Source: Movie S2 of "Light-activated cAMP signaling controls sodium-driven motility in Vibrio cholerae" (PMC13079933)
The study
The authors film swimming cells of V. cholerae O1 strain AJ10, isolated from a river in Okinawa, Japan, under different lighting. They track single cells and test whether visible light affects motility, which wavelengths matter, and what signalling might be involved. The bacterium swims with a sodium-driven polar flagellum.

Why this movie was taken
It is one of a set comparing spectral bands selected with band-pass filters (400-700, 430-470, 520-570 and 620-680 nm); this one is the blue band, 430-470 nm. It is a single dark-field view: cells appear as bright spots or short rods on a darker background. No fluorescent marker is mentioned. The caption does not name the strain; the text implies unmodified AJ10. Printed labels give the wavelength band and 'Light off' or 'Light on'; overall image brightness and noise also differ between these states. The methods state recording at 60 frames per second for 10 to 20 s; this file's playback speed is not stated, and many frames are duplicates. No clock or scale bar is visible in the frames supplied.

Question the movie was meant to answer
Does the swimming of the cells differ between blue light off and on, and if so, how?

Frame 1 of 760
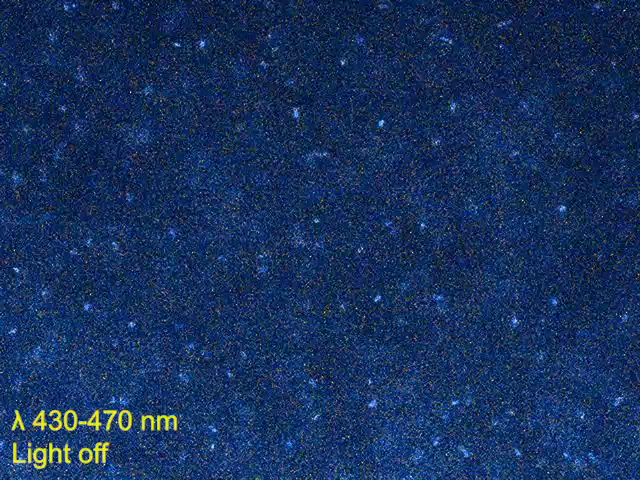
These are free-swimming *Vibrio cholerae*, small curved rods that each normally carry a single sheathed flagellum at one pole. Sodium ions flowing inward through PomA/PomB stator units turn the flagellar motor. In related polar-flagellated vibrios, rotation one way pushes the cell forward and reversal pulls it back, often followed by a flick of the flagellum that reorients it. Phosphorylated CheY normally controls the switching, so a stimulus could alter turning through the chemotaxis pathway, or speed through the sodium gradient or the motor itself. The experiment asks whether blue light does either. Flavin-based photoreceptors absorb in this band, but so do flavins and porphyrins that generate damaging oxidants, so a response alone would not identify the sensor.

The population is now in its "Light off" baseline, though some weak light must still reach the cells for them to scatter it into view. Dozens of separate cells are scattered without obvious clustering; some are compact points or short rods and others diffuse, probably because they lie at different depths in the fluid. The flagella are not resolved, and the faintest cells may be lost in the noise. One frame cannot show which cells are swimming, how fast, or how often they turn.

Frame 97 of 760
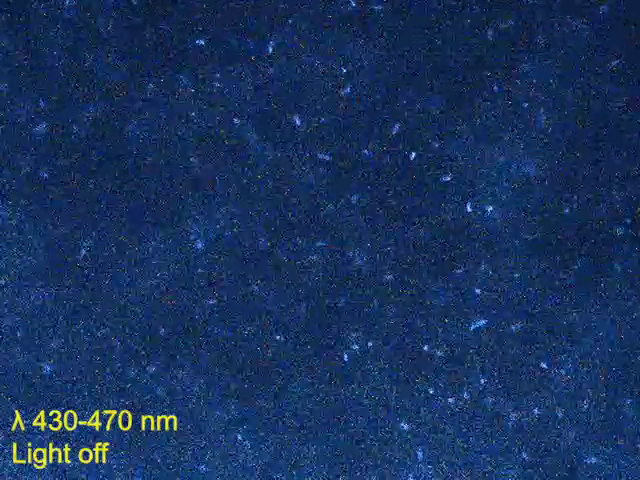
The cells are swimming in their unlit baseline, probably driven by sodium-powered flagella. Tracks through the interval show a little over half of the tracked time spent in directed movement, at a median of roughly three body lengths per 20 frames and in all directions, so neither stage drift nor uniform flow explains it. Very fast runs, above six body lengths per 20 frames, are almost absent.

A large second class lingers: over half of the brightest bodies seen at the start are still within about a body length of their places at the end. One lies in the upper middle of the field. They may be non-motile or stuck to the glass. An elongated body, more than twice the length of its neighbours and so possibly a cell close to division or two cells together, creeps a few body lengths and sharpens from a diffuse patch into a rod as it enters the focal plane. Such slow movement could be drift rather than propulsion.

Cells also move in depth, so some fade out or appear. Few tracks last through a sharp turn, so reversal rate remains unmeasured here.

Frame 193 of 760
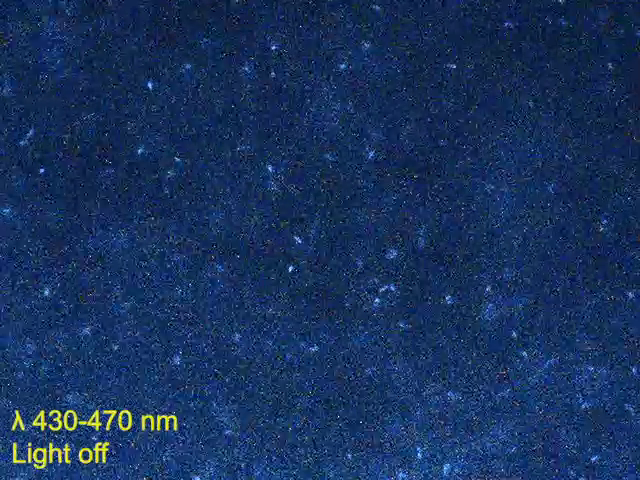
The population keeps swimming without the blue stimulus, at the same pace as before: movers again cover about three body lengths per 20 frames, on headings that largely cancel out, so bulk flow cannot account for it. Sodium-driven flagella probably supply that movement; Brownian motion alone should produce much smaller displacements.

The elongated body stays within a few body lengths and changes from a distinct rod to a diffuse patch, probably by tilting or leaving the focal plane. This favours passive drift or loose tethering over a sustained run. A cell in the upper middle of the field remains near its earlier place, and another near the lower edge appears to do the same. They belong to a large lingering class: more than half of the brightest bodies hold their places through the interval.

No population-wide slowing or stopping is evident. A few tracks bend back sharply, but too many cells leave focus in mid-run to give a reversal frequency.

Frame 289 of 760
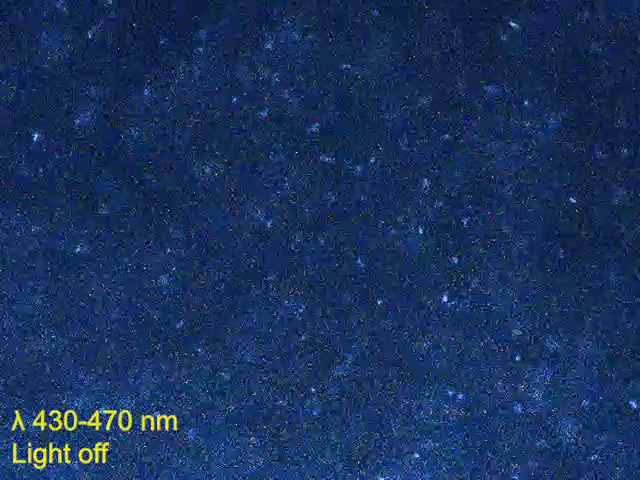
The population remains in its baseline, with movers still covering about three body lengths per 20 frames and no lasting slowdown, clustering or depletion. Continued sodium influx through the flagellar stators is the likely power source. This steadiness makes the dark period a usable reference for any later change in speed.

Beside the swimmers, a large class of cells stays put: more than half of the brightest bodies are still within about a body length of their earlier places. One right of centre, in the lower half of the field, stays close to the same spot for much of the interval, as does another near the lower edge. The cell in the upper middle also seems to stay, but becomes faint and diffuse. These are probably surface-attached or non-motile cells, and their changing brightness could come from tilting or wobbling about an attachment point. They also act as fixed landmarks, arguing against stage drift.

The elongated body can no longer be identified securely, so its fate is unknown. Reversal frequency still cannot be read, because cells often leave focus before a turn is complete.

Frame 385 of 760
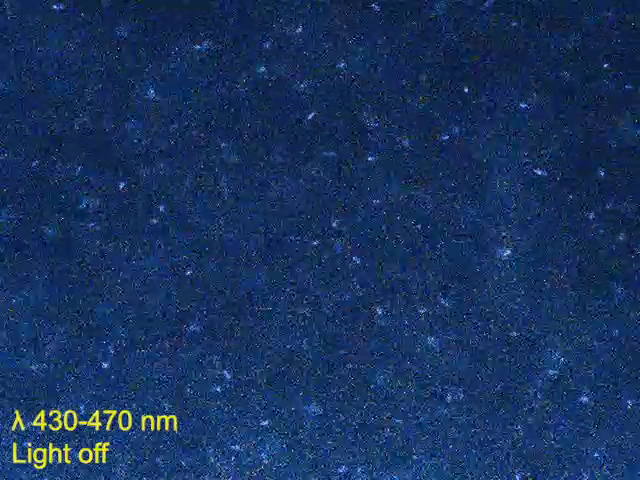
Many cells are still swimming in the unlit baseline, at about three body lengths per 20 frames and on scattered headings. They show no lasting slowdown or accumulation, so sodium-driven flagellar rotation probably continues without the bright blue stimulus.

The apparently non-swimming class persists and is large: more than half of the brightest bodies keep their places. The cell right of centre in the lower half and the one near the lower edge do so, and another near the top edge, right of centre, does the same while fading from a bright rod to a faint spot. A cell fixed in place but tilting or wobbling could fade this way, so dimming need not mean departure.

Right of centre, a body surrounded by diffuse scatter appears to creep a short way toward the top of the field, if it is the same object each time. It may be a small clump or overlapping cells at different depths. With neighbours holding still, its shift is not stage drift, but slow swimming and passive drift cannot be separated. Reversal frequency remains unmeasured.

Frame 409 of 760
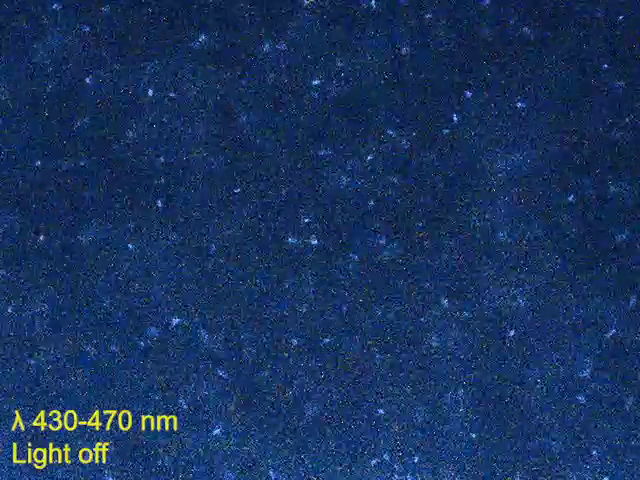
The cells are still in their unlit baseline, and closer-spaced views divide them into movers and lingerers. Tracked movers still cover about three body lengths per 20 frames. In the lower half, one cell left of centre and another nearer the midline each advance in small, same-direction steps over the later part of the interval, as expected if the polar flagellum drives a smooth run. Across the field the headings cancel out, so these two are not being carried by a common flow. Many other bright cells appear or vanish without a traceable path, through changes in depth or loss in the noise.

About two dozen cells keep nearly the same positions, including the landmark right of centre, a rod and a close pair near the middle, and another cell there that brightens and dims in place. These cells may be surface-attached, have stopped motors, or be only slow over this short interval. Because they linger before the bright blue light, stationary cells seen later cannot automatically be blamed on it.

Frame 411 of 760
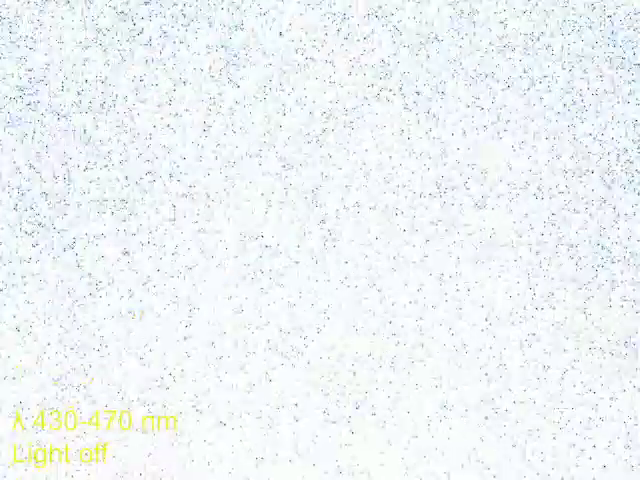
The cells have probably just been hit by the blue light, although their swimming cannot be read at this moment. Within two frames the whole field saturates and every cell is lost, most likely because a camera set for the dim baseline is overwhelmed as the lamp comes on. The label still reads "Light off", so it may lag the real stimulus, and any response is better timed from this flash. The disappearance of the cells says nothing about stopping, lysis or departure.

If the light has arrived, any flavin or porphyrin in the cells would absorb it almost at once. A change in swimming would follow later: in other bacteria, chemotaxis signalling through CheY takes roughly tenths of a second to alter motor switching, while oxidative damage or a falling sodium gradient would usually act more slowly. Once cells can be seen again, the test is whether the movers change speed or turning, and whether the lingerers seen before the flash remain in place.

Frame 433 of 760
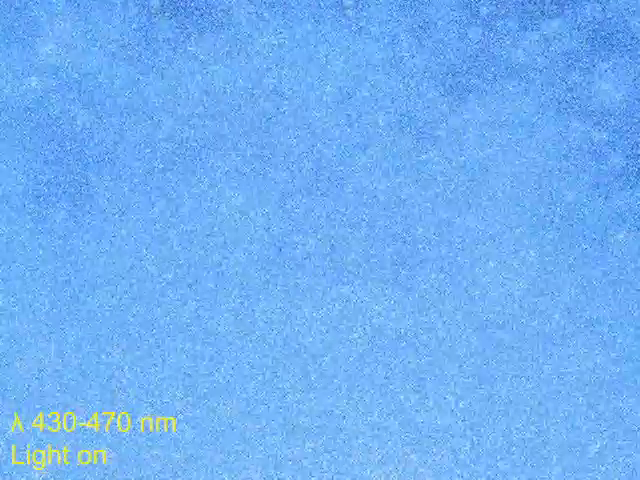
The cells are now under blue light, but their response is still hidden, because the glare drowns the scattered light that makes each cell visible. The field stays washed out as the label changes to "Light on" and then darkens gradually, probably as the camera lowers its gain. The label follows the flash by several frames, which supports timing exposure from the flash.

By the end, a few faint, diffuse patches emerge near the top of the field, where the glare is weakest. They may be cells, but none can be matched to an earlier mover or lingerer.

Any fast change in motor switching through CheY could therefore begin, and even adapt, unseen in this gap. How long the gap lasts is uncertain, since playback speed is unknown. Once the cells reappear, their swimming will show an already exposed population, not necessarily its first reaction.

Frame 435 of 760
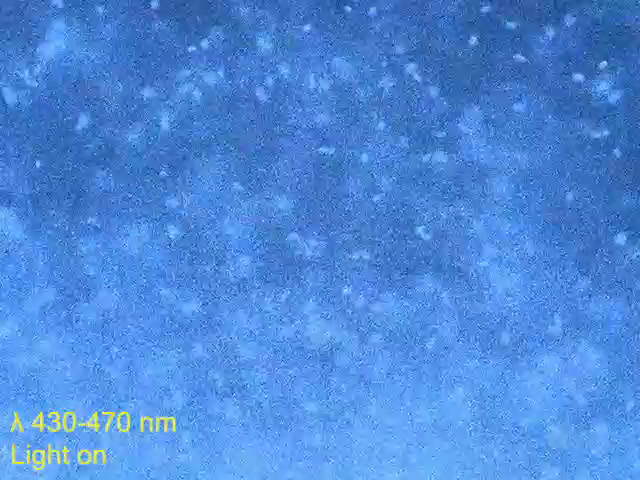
The cells have come through the first moments of blue light as intact bodies, still spread through the fluid. Dozens reappear within two frames as compact spots, short rods and diffuse patches, mostly in the upper half of the field. This supports the earlier reading that glare hid them and argues against mass lysis or departure. The lower cells remain largely veiled, so their scarcity is not evidence that cells avoid the light.

Whether the motors are still turning cannot be told, because the cells are clear in only one of these two frames. A few lie close together, but that could be chance or overlap in depth rather than light-induced clustering. Brighter illumination may also reveal cells too faint to see before, so counts cannot be compared directly with the baseline. In the coming frames, frequent reversals would point to altered CheY control of switching, whereas a steady loss of speed would fit a weakened sodium gradient or motor. Neither pattern would be proof.

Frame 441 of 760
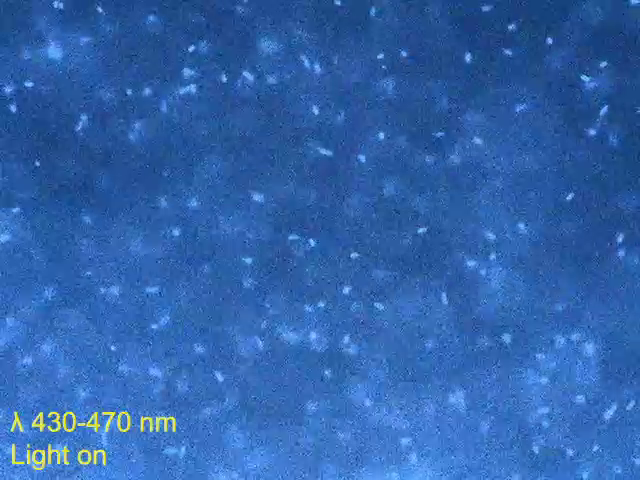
At least some cells are still moving under blue light, while many others barely shift. As the glare clears, one cell near the top, right of centre, advances a body length or two toward the field centre, while a neighbour edges sideways. Their different headings argue against uniform flow and suggest that some flagellar motors still turn, although this short interval cannot fully exclude drift or Brownian motion.

Many bodies in the upper and middle field, including an elongated rod just above the middle, keep nearly the same positions. A good share of them were already in these places before the flash: nearly half of the brightest lingerers from the last unlit frames, that rod among them, have a counterpart within about a body length, far more than chance would give. These cells were therefore not stopped by the light; they were probably attached or non-motile beforehand. Brighter light also makes attached or dead cells easier to see.

Cells now appear across the lower half too, confirming that glare explained their absence. Speed, turning rates and a change in the swimming fraction need longer tracks.

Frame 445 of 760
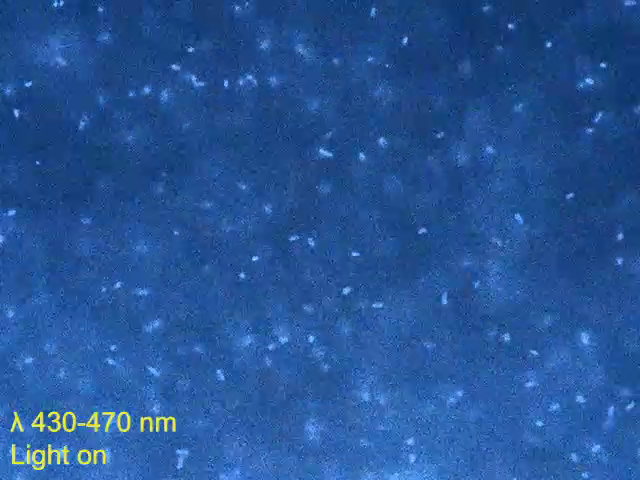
The cells still show two behaviours under blue light: some travel short distances, while a large fraction stay in place. One cell near the top, right of centre, moves about a body length toward the top edge. Another, left of centre, heads down and toward the midline, and a third, in the upper right, advances toward the lower right. These different headings make uniform flow less likely and suggest that sodium-driven motors still turn in at least some cells, though drift or Brownian motion could explain the smallest steps.

At least two dozen cells hold position, including the rod just above the middle. Another rod, just below the middle, swings its long axis without travelling, as a loosely attached or non-swimming body would. No mover is seen to stop or reverse, so these cells cannot be called light-arrested. Most displacement falls in one step, probably from uneven frame timing rather than a burst of swimming, so speed remains unmeasured.

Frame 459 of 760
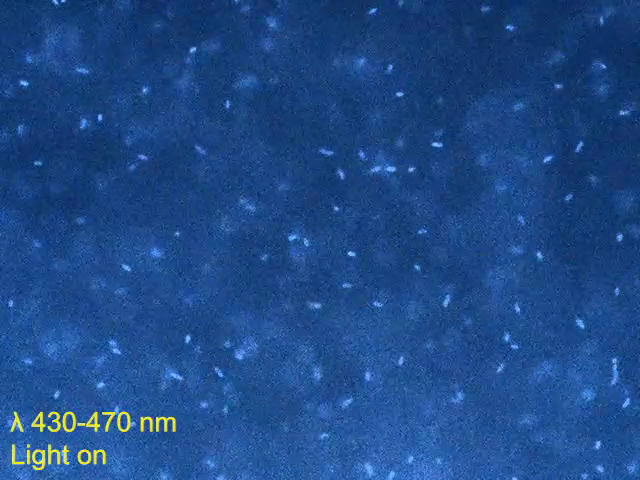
Some cells swim fast under blue light, so exposure has not stopped every flagellar motor and may have speeded some up. Just above the middle, one cell advances about five body lengths up and to the right, sharpening from a diffuse patch into a rod as it nears focus. It moves along its long axis without reversing, as expected of a run driven by the sodium-powered polar flagellum. Left of the midline, another cell runs down and toward the midline for about six body lengths in the same 14 frames. The unlit median would give only about two. The two runs point in different directions, and a close pair below them stays almost fixed, which argues against bulk flow.

At least fifteen cells hold their positions, but several from the loose row in the upper left have left their places. The count of two dozen stationary cells at frame 445 therefore probably included slow swimmers caught over too short an interval. Most of the brightest lingerers, including the close pair, held almost the same places in the last unlit frames, so they were not arrested by the light. A few long runs cannot yet establish a population change, or show whether CheY-controlled turning is altered.

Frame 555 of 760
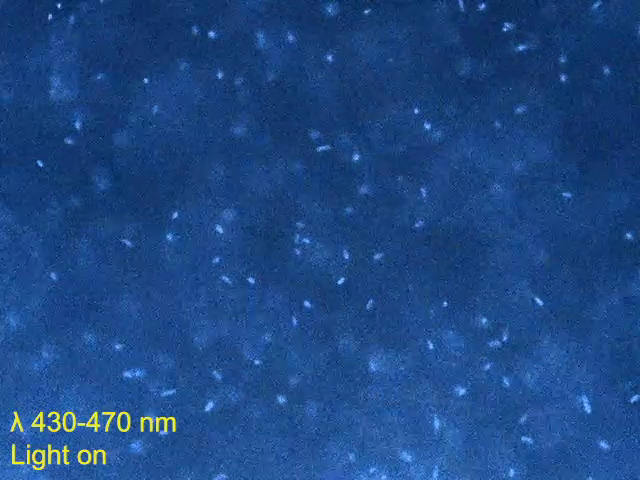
Blue-lit cells now swim markedly faster than they did in the dark. Tracked movers cover a median of about five body lengths per 20 frames, against about three before, and about a third exceed six, a pace almost no cell reached in the baseline. Their paths now show as long, widely spaced steps on scattered headings, so flow is not the cause. Higher motor torque would produce this, for instance from a stronger sodium gradient, more engaged stators or a signal acting on the motor, but the movie does not report which. Oxidative damage or loss of the sodium gradient, if occurring, has not caused a collective arrest.

A large class still stays behind. Around the centre, at least five cells and the close pair, already in place before the flash, stay within about a body length throughout. Two of these cells turn from lying across the field to a steep angle without travelling, suggesting loose surface attachment or Brownian rotation of non-swimming cells. A compact body also becomes visible beside the pair and remains there, though it may have come into focus rather than settled.

The upper-left row and the line of three above the middle have dispersed. Whether CheY-controlled turning has changed remains unresolved.

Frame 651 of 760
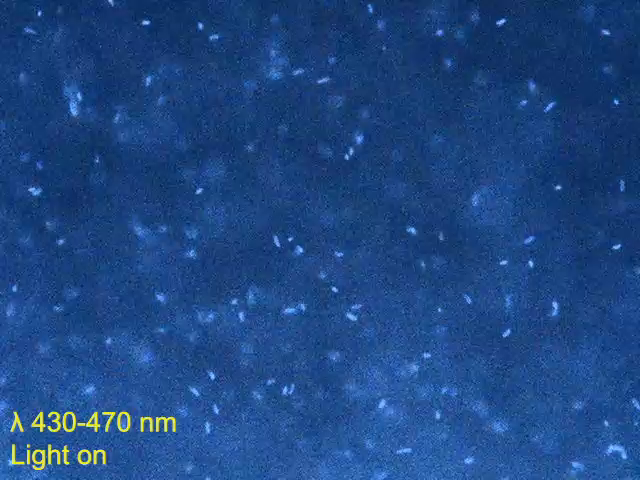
The faster swimming persists: movers still cover about five body lengths per 20 frames, roughly 1.7 times the unlit pace, and more than a third exceed six. Sodium-driven motors therefore probably keep turning at higher power in many cells, and continued light has neither reversed the gain nor halted the population. By the end, several bright cells have entered an area just below the centre that was nearly empty shortly before. Their nearness there is transient, so it does not show that the light attracts or clusters them.

The lingerers near the centre look like a stable class. The small group that includes the close pair keeps its place, changing its internal arrangement, and two cells to its right shift only about a body length. Other cells in the earlier central cluster cannot be matched, so some may have been slow swimmers. Such small shifts fit loose tethering or Brownian drift of non-swimming cells.

In the upper left, a diffuse, elongated body stays near one spot and partly sharpens into a narrow, bent rod with one end still blurred. It is probably a filamentous cell or an end-to-end chain tilted through the focal plane. CheY-controlled reversal remains unmeasured.

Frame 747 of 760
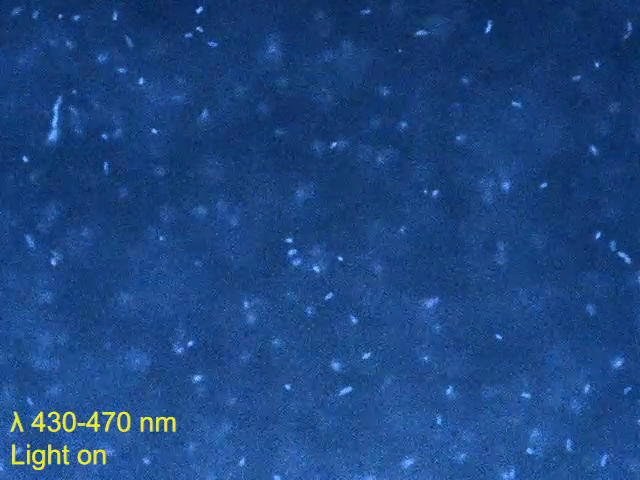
The cells keep their raised speed near the end of the blue exposure: movers cover about five body lengths per 20 frames, and about a third still exceed six. A sustained gain of this kind argues against progressive light damage to the sodium gradient or the motor within this exposure. The small group left of centre again keeps its place while rearranging slightly, and a cell to its right barely shifts, so the lingering class also persists beside the fast swimmers.

The elongated body in the upper left comes fully into focus as a narrow, slightly bent rod between four and five cell lengths long, which supports a filamentous cell or an end-to-end chain. It creeps two to three cell lengths left and downward and tilts while the central group holds still, which suggests drift rather than firm attachment. Filamentation takes growth without division, so this brief exposure is unlikely to have caused it.

Movers and lingerers occur in both light states; what differs is the pace of the movers. Few tracks hold through a sharp turn, so CheY-controlled turning cannot be compared.

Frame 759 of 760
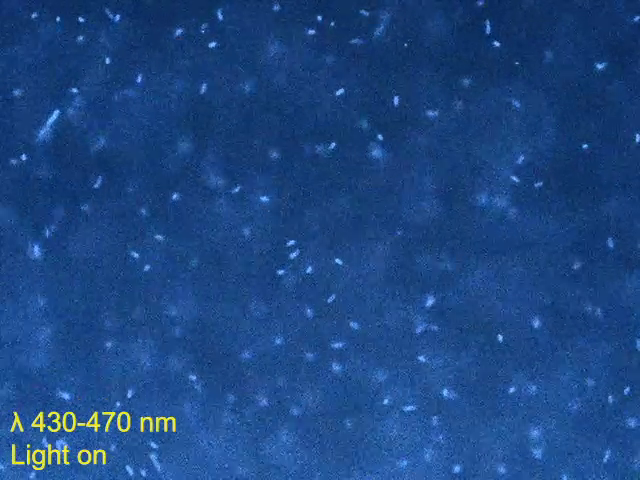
Blue-lit cells still swim on independent headings as the movie ends, and those that swim still outpace the unlit population; several cross many body lengths within these 12 frames. Near the left edge, two slower neighbours approach each other, one moving up and right, the other down and right, in small successive steps. Uniform flow would not do that. Below the long rod, another cell slides about one and a half body lengths along its long axis without reversing, perhaps a slow swimmer.

At least ten cells, including several below and right of the centre, stay within roughly half a body length, so the lingerers remain widespread. One, left of centre, changes from a point to a short rod without travelling, as a non-swimming or loosely tethered cell would when tipping.

The long rod pivots nearly in place toward a diagonal, with no sign of propulsion.

The light has therefore not abolished swimming, and to the end the motile cells keep the higher speed they showed soon after it came on. Whether turning also changed is still open.

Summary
*Vibrio cholerae* normally swims with one sheathed polar flagellum, turned by sodium entering through PomA/PomB; CheY signalling controls motor switching. None of these parts is visible here, so their roles come from other work.

In the baseline (frames 1–409), movers covered a steady median of about three body lengths per 20 frames on scattered headings, while more than half of the brightest bodies lingered. At frame 411 the lamp apparently came on, and glare hid the cells until about frame 435, so any immediate reaction was lost. By 445–459 some cells were making runs of five to six body lengths in 14 frames. From 459 to the end, movers covered about five body lengths per 20 frames. About a third exceeded six for most of that time, which almost none had done unlit, and the gain did not fade. A large lingering class stayed throughout. Frame numbers serve as times because playback speed is unknown.

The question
Yes: motile cells swim faster under blue light. The tracked median rises about 1.7-fold; an estimate from whole-field intensity fluctuations, which needs no tracking, puts the rise at about twofold or more. The rise does not come from clearer images, because adding dark-state noise to the lit frames leaves it in place. The paper's white and green movies show smaller rises by the same measure (roughly 1.3- to 1.4-fold), and the red movie shows none. Flow cannot explain it, since headings stay scattered. I saw no arrest, attraction or avoidance.

One caution: the lingerers also jitter more when lit, up to about twofold, so a difference in playback timing between the two states is not fully excluded, although duplicate frames recur at the same rate in both. Whether reversal rate or the swimming fraction changes is not resolved. The onset is hidden (411–435), and this movie does not show which sensor or signal acts.

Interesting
1. Many lingerers span both light states. Twenty-seven of the 40 brightest held almost the same places before and after the flash, where about one would match by chance. They were therefore attached or non-motile beforehand, not arrested by light. Confidence is high for the group, lower for each cell. Focusing on the glass would separate attached from dead cells.

2. The close pair left of centre was already there before the flash. The small group around it rearranges without dispersing. It could be loose surface attachment; MSHA pili help *V. cholerae* hold surfaces in other work. Confidence in the persistence is moderate to high, in the mechanism low. Compare *mshA* mutants.

3. The speed gain is in place within roughly 35–50 frames of the flash, which favours direct action on the motor or its power supply over new gene expression. In the spirochete *Leptospira kobayashii*, light-made cAMP alters swimming in under a second, with responses to blue and green but not red (PMC9043183). A similar route here is a guess; an adenylate cyclase mutant would test it.

4. The long, slightly bent rod (about 629–759) drifts and pivots without evident propulsion. It may be a filament or a chain. Induced *V. cholerae* filaments can swim, but slowly (PMC11708025), so immobility is not expected of every filament. Confidence that it is unusually long is high, in its nature low. Membrane and DNA dyes would reveal septa.

